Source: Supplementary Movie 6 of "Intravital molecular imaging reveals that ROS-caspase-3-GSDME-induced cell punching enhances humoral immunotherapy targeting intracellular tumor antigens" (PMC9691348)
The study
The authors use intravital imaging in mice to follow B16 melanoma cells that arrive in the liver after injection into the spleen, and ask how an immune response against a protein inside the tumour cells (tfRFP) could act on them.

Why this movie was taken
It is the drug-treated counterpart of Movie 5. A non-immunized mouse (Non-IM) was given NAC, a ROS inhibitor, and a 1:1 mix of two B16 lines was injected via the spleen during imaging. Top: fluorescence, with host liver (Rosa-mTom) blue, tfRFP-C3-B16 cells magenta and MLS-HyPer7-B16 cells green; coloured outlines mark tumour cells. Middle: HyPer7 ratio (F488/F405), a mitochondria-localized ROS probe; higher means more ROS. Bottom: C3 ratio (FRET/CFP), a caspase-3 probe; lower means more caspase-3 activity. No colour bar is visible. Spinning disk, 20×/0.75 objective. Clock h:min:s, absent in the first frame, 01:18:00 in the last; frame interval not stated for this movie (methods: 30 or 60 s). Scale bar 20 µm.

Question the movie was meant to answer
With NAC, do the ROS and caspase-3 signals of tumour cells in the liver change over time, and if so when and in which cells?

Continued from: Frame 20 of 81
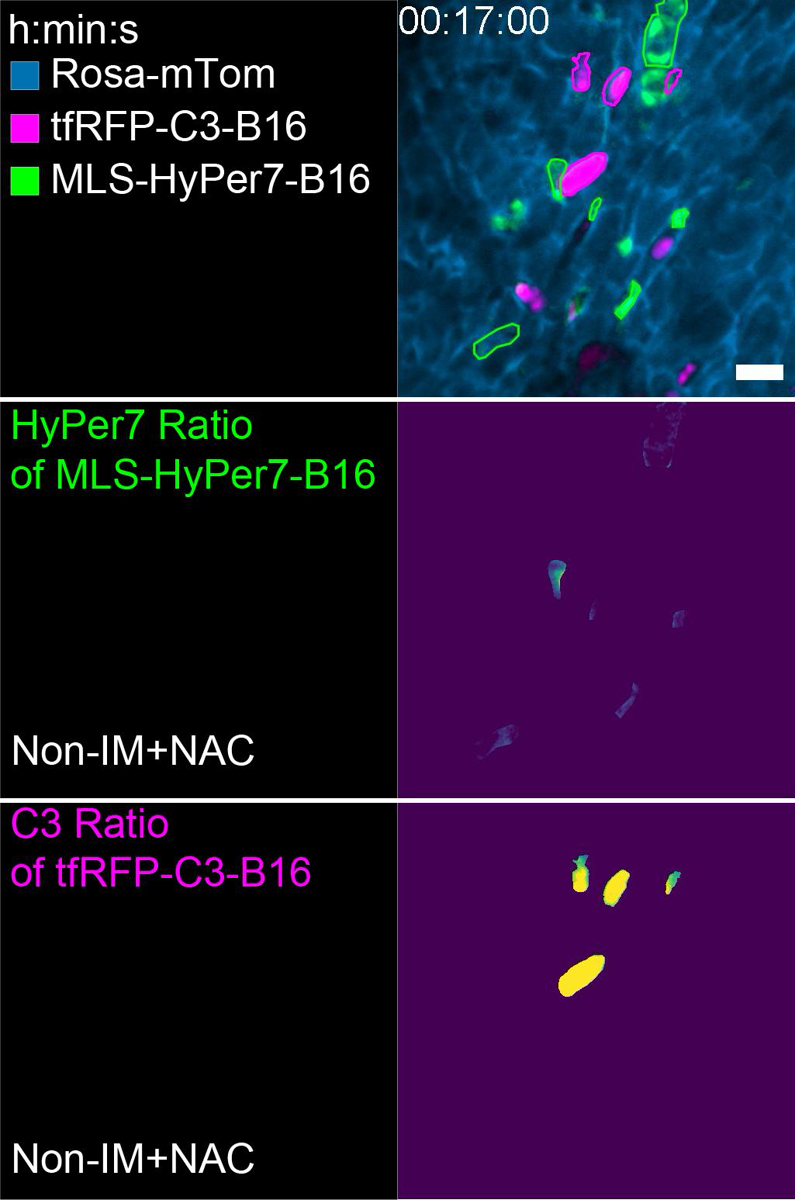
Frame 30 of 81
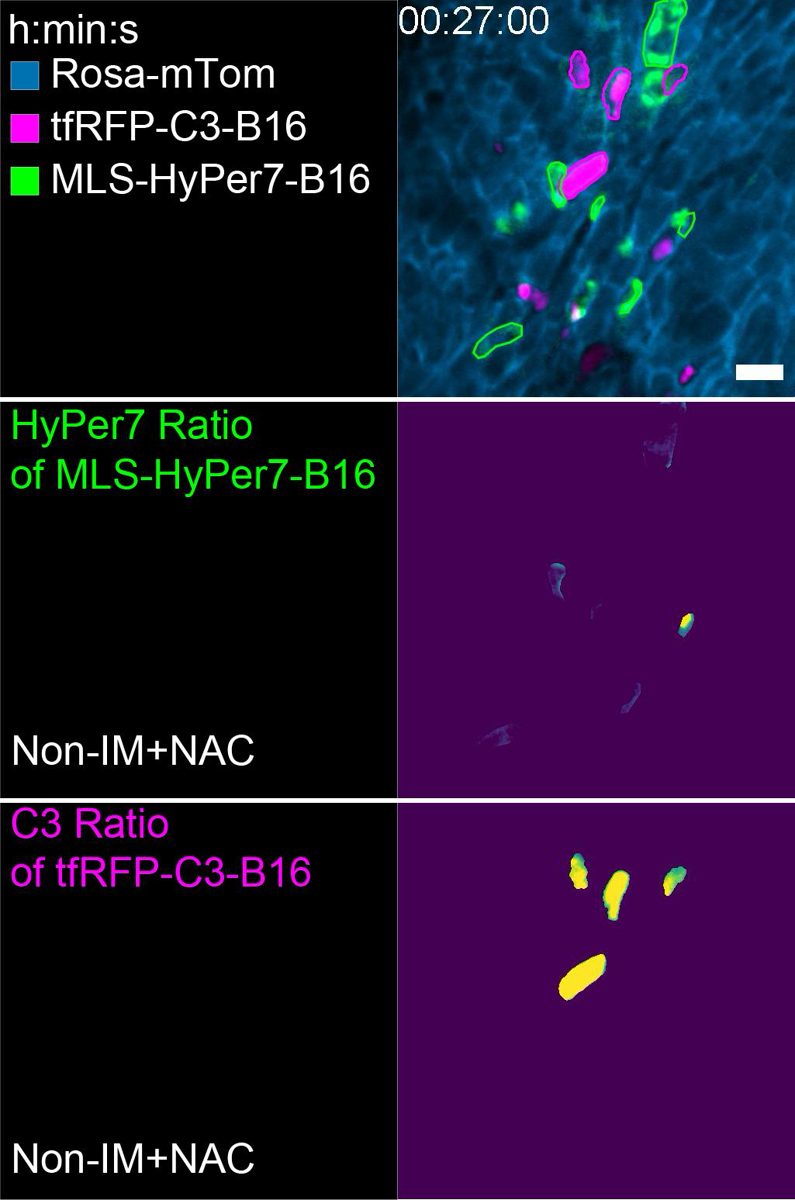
One small MLS-HyPer7 cell, lodged near a tfRFP body, now gives the highest mitochondrial ROS reading since the previous note, while the other HyPer7 cells stay low. A hot spot appeared along one edge at 23 minutes, came and went, and spread over much of the measured area at 27 minutes as the cell's compact fluorescence became ragged. Injury with mitochondrial oxidation despite NAC is possible, but the outline now sits about 3 µm off the cell, so a mismatch between the two HyPer7 exposures could produce the same jump.

The paired HyPer7 cell keeps its hot rim until 21 minutes and loses it at 22, with one brief return at 26. In the minute of the loss the liver slips slightly and several other tumour cells change profile, so altered overlap with the neighbour explains the step at least as well as mitochondrial re-reduction; spill-over stays open.

The middle tfRFP-C3 cell pushed out or was drawn into a narrow tail from 21 minutes, then thickened into a longer body of about 23 µm. Its C3 ratio stays high, so this looks like deformation in the vessel without caspase-3 activation. The cell beside the bright HyPer7 cell stays mixed; its profile almost disappeared at 21 minutes and returned at 22, again with the slip. The two-lobed body at the field edge is compact again, weakening the fragmentation reading.

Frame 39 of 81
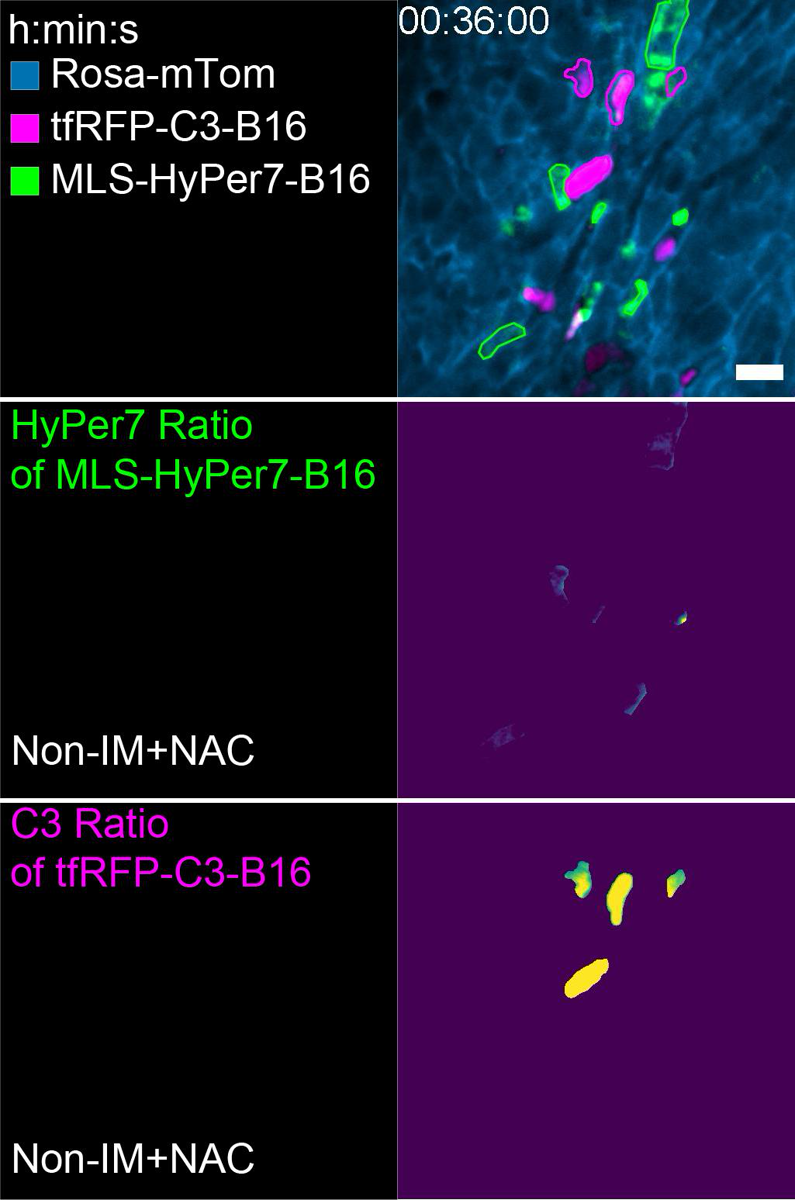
The small MLS-HyPer7 cell near the tfRFP body has not progressed to injury. Its ragged outline was compact again within a minute, but its ratio was still high then and shrank over four minutes, to baseline by 32 minutes. That decay outlasts a single mismatched exposure and is about as fast as mitochondrial HyPer7 recovers in other cells, so a real, reversible oxidation is plausible; the signal stayed on one side of the cell, however, which keeps edge mismatch open. A smaller edge spot returned from 34 minutes. The paired cell has no hot rim, and the elongated HyPer7 cell beyond the tfRFP body creeps up slightly from 32 minutes while remaining low.

The farthest tfRFP-C3 cell is putting out blunt, changing lobes, and the lower C3 ratio now covers much of its upper part. This patch has lasted longer than earlier flickers, so local caspase-3 activity is possible, but cleaved probe should diffuse through the cell, and the lobes are thin and dim. The middle cell lengthened a little more, to about 25 µm by 34 minutes, and its narrow tail filled out into a blunt end while its ratio stayed high, so it is being remodelled rather than fragmenting.

Mixed tumour material lower in the field has stretched along its sinusoid and stayed lodged, probably pulled by flow.

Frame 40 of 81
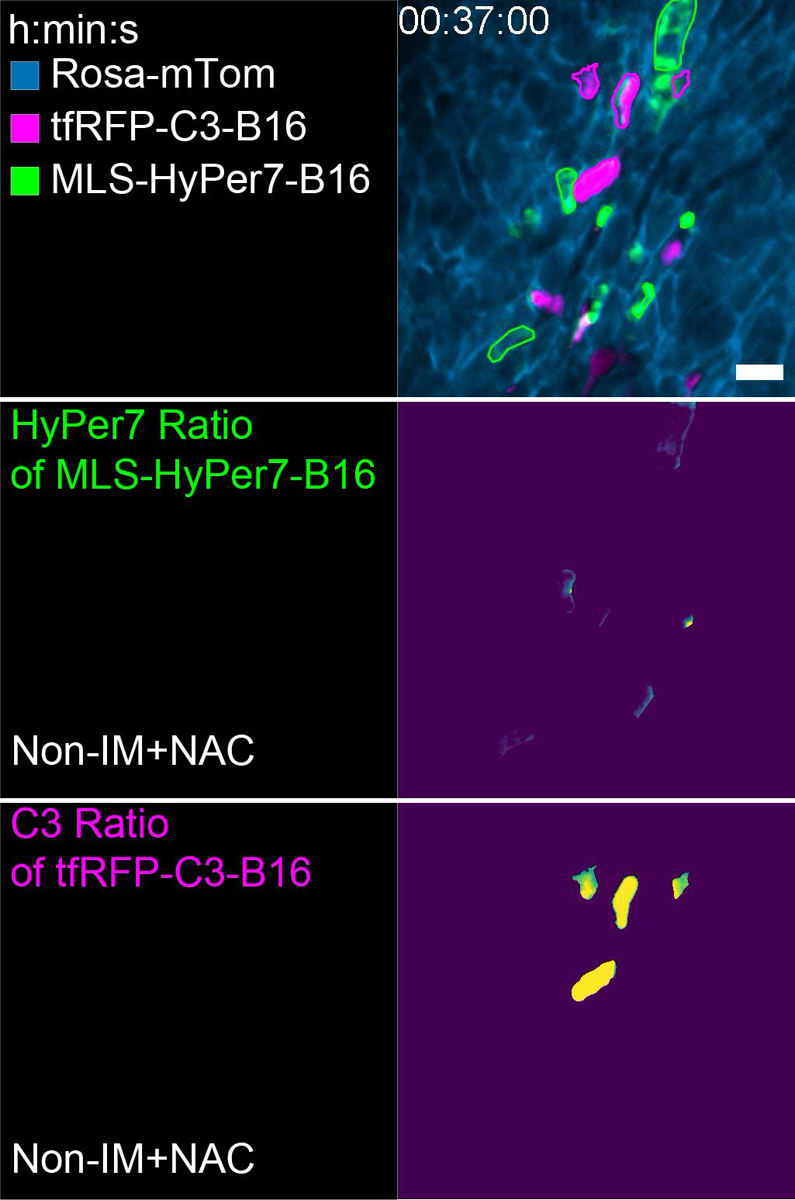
Over this minute the lodged B16 cells change little: tumour cells and host membranes move together by a few micrometres, so the liver has shifted and the cells remain arrested rather than migrating.

The tfRFP-C3 cell farthest from the bright HyPer7 cell now has a spikier upper edge, still with a lower C3 ratio, while its lower body reads high. Its thin lobes are probably still being remodelled. A patch that stays at one end argues against cell-wide caspase-3 activation, and weak signal there remains a good alternative. The cell beside the bright HyPer7 cell looks smaller and still mixed, which the tissue shift could explain. The middle and paired tfRFP-C3 cells stay high.

Mitochondrial ROS remains low overall. The small HyPer7 cell keeps its tiny edge spot, and a pinpoint reappears where the paired HyPer7 cell touches its neighbour. Neither has spread, so local oxidation cannot be separated from edge mismatch or, at the contact, spill-over.

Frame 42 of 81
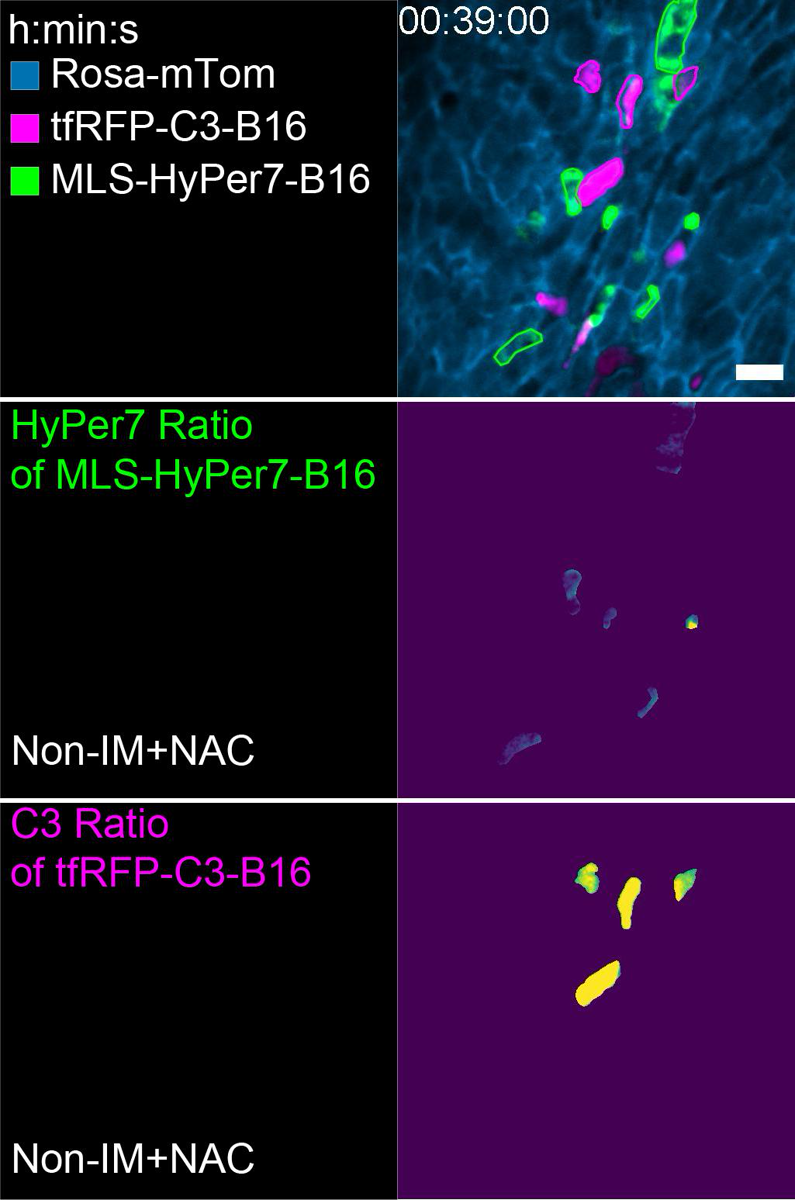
The farthest tfRFP-C3 cell shows no clear apoptosis. Within a minute its spiky upper edge rounds into blunt lobes and much of its body returns to a high C3 ratio, before easing down again in the next. Cleaved probe would not be restored that quickly, so the lower patch has at least partly reflected weak signal from thin lobes. The cell beside the bright HyPer7 cell shows a larger profile again but stays mixed, while the middle and paired cells stay high.

The liver shifts by a further 2 µm or so, and several HyPer7 cells present larger measured profiles, as a small change of depth would produce. Mitochondrial ROS is still low in most of them, and the pinpoint at the paired cell's contact is gone. The small HyPer7 cell is the exception: its high-ratio spot has persisted and now fills more of its lower end while the cell stays compact. Local oxidation is plausible, though edge mismatch remains possible in so small a cell.

The mixed tumour material draws out a thin, bead-tipped tail along its sinusoid, probably pulled by flow. A nearby HyPer7 body dims, perhaps leaving the optical plane.

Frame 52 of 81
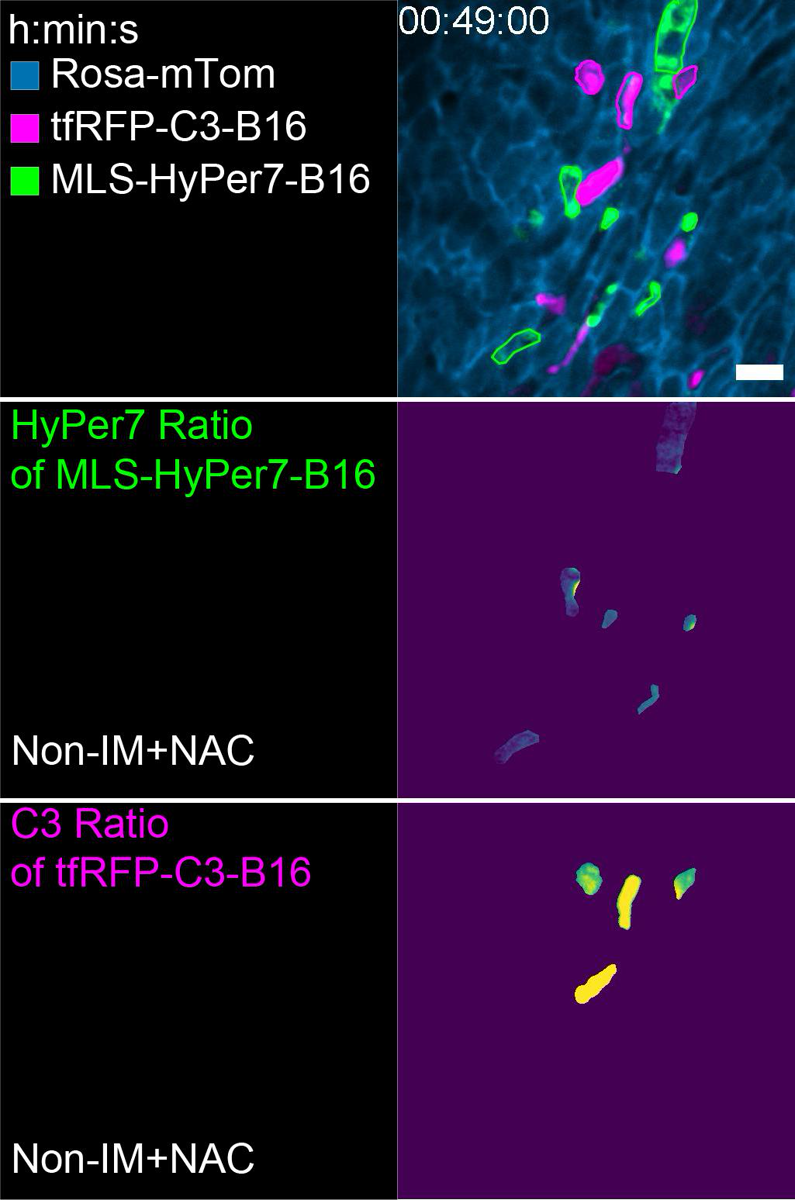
Two MLS-HyPer7 cells now show a slow rise in mitochondrial ratio across the whole cell. The elongated cell beyond the tfRFP body and the small one just below the paired cells each climb steadily from 39 minutes, by roughly one and a half to twofold, yet stay in the lowest third of the scale. Their fluorescence hardly changes and no neighbour touches them, so a mild matrix oxidation despite NAC is plausible, although the tissue's earlier change of depth could have helped. The paired cell regains its hot rim at the contact, where spill-over remains possible, while the small cell near the tfRFP body keeps a one-sided hot area that shrinks.

The farthest tfRFP-C3 cell may be activating caspase-3. Its C3 ratio falls gradually from near the top of the scale to a low at about 46 minutes and is only slightly higher now, across most of the body, even after a side projection is withdrawn and the cell rounds up. Its tfRFP has not dimmed, which weakens the thin-lobe explanation. The cell beside the bright HyPer7 cell drops in one step at 42 minutes and stays lower, with a high ratio only at its lower tip. Partial probe cleavage fits, but acceptor bleaching could contribute, and the middle and paired cells sit at the top of the scale, where a small fall would be hidden.

The mixed material's tail lengthens to about 22 µm, probably under flow.

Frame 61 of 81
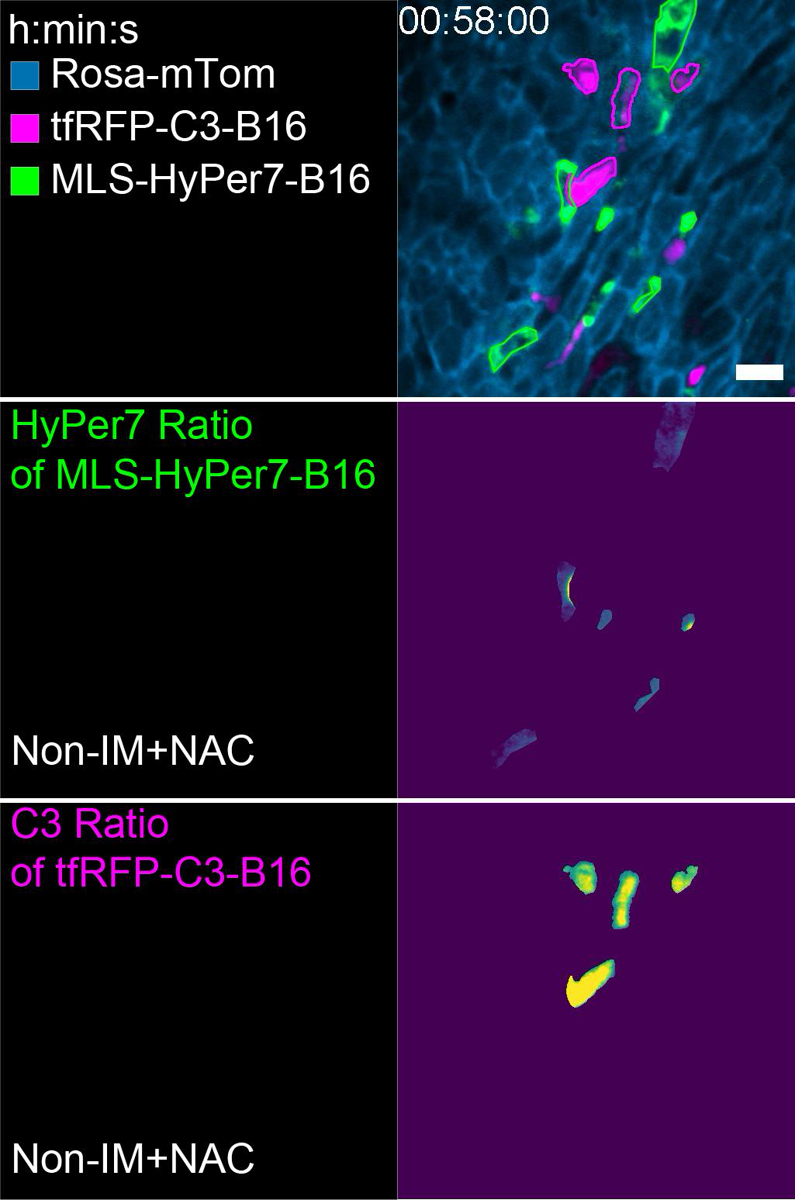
The middle tfRFP-C3 cell is losing its tfRFP: the signal falls to roughly a quarter within nine minutes, and its C3 ratio begins to drop, leaving a lower rim around a high core. Its outline keeps a length of about 28 µm, the farthest tfRFP-C3 cell in the same row stays bright, and the surrounding host membranes change little, so selective leakage through a damaged membrane is at least as likely as retreat from the optical plane. Weak edges could also lower the ratio without caspase-3.

The farthest tfRFP-C3 cell does not recover: its average ratio stays reduced, and only its lower side regains brighter patches while the lobed upper side stays low. A lasting partial cleavage remains possible there. The cell beside the bright HyPer7 cell is different, rising within three minutes to the level it had at the start; cleaved probe should not recover so fast, so caspase-3 activation in it is unlikely.

The slow HyPer7 rise in the elongated cell and the cell below the pair levels off, still in the lowest third of the scale. The paired cell's hot rim comes and goes within one or two minutes, favouring spill-over or exposure mismatch, while the small cell keeps its local hot spot.

The mixed material's tail loses its bead and shortens from about 29 to 20 µm; a tfRFP piece about 11 µm long appears just beyond it at 54 minutes and is gone a minute later, probably shed and carried off by flow. The tail tip then reaches out again.

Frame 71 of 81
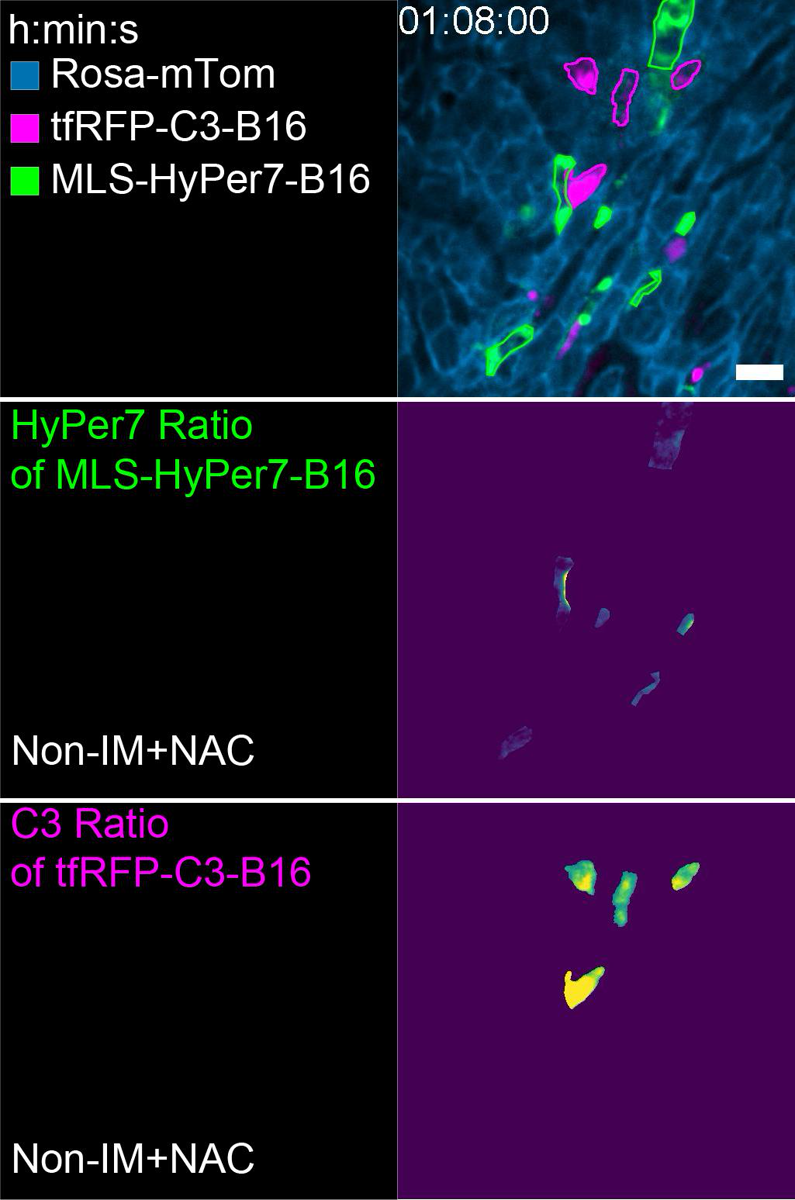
The middle tfRFP-C3 cell now gives the clearest candidate for caspase-3 activation. Its high C3 core shrinks steadily from 58 minutes and is gone by 64, after which most of the body reads intermediate and keeps drifting down. A fall across the whole cell fits cleaved probe spreading through the cytoplasm, but tfRFP faded first and is now almost lost, so leakage, bleaching or partial exit from the optical plane could produce the same change. The cell keeps its elongated shape, about 27 µm long, without obvious blebbing.

The paired tfRFP-C3 cell's bulk stays at the top of the scale, with lower values only in its thin upper tip. The two other C3 cells remain mixed, neither rising nor falling overall.

Mitochondrial ROS does not rise alongside this. The slow increase in the elongated HyPer7 cell and in the cell below the pair reverses, and both decline toward earlier values, so any oxidation there was mild and reversible. The small cell's hot spot shrinks to an edge, but its body keeps an intermediate ratio, and the paired cell's rim fluctuates, disappearing at 65 minutes and strong again at its contact by 67. The mixed material's tfRFP tail shortens only slightly, to about 17 µm.

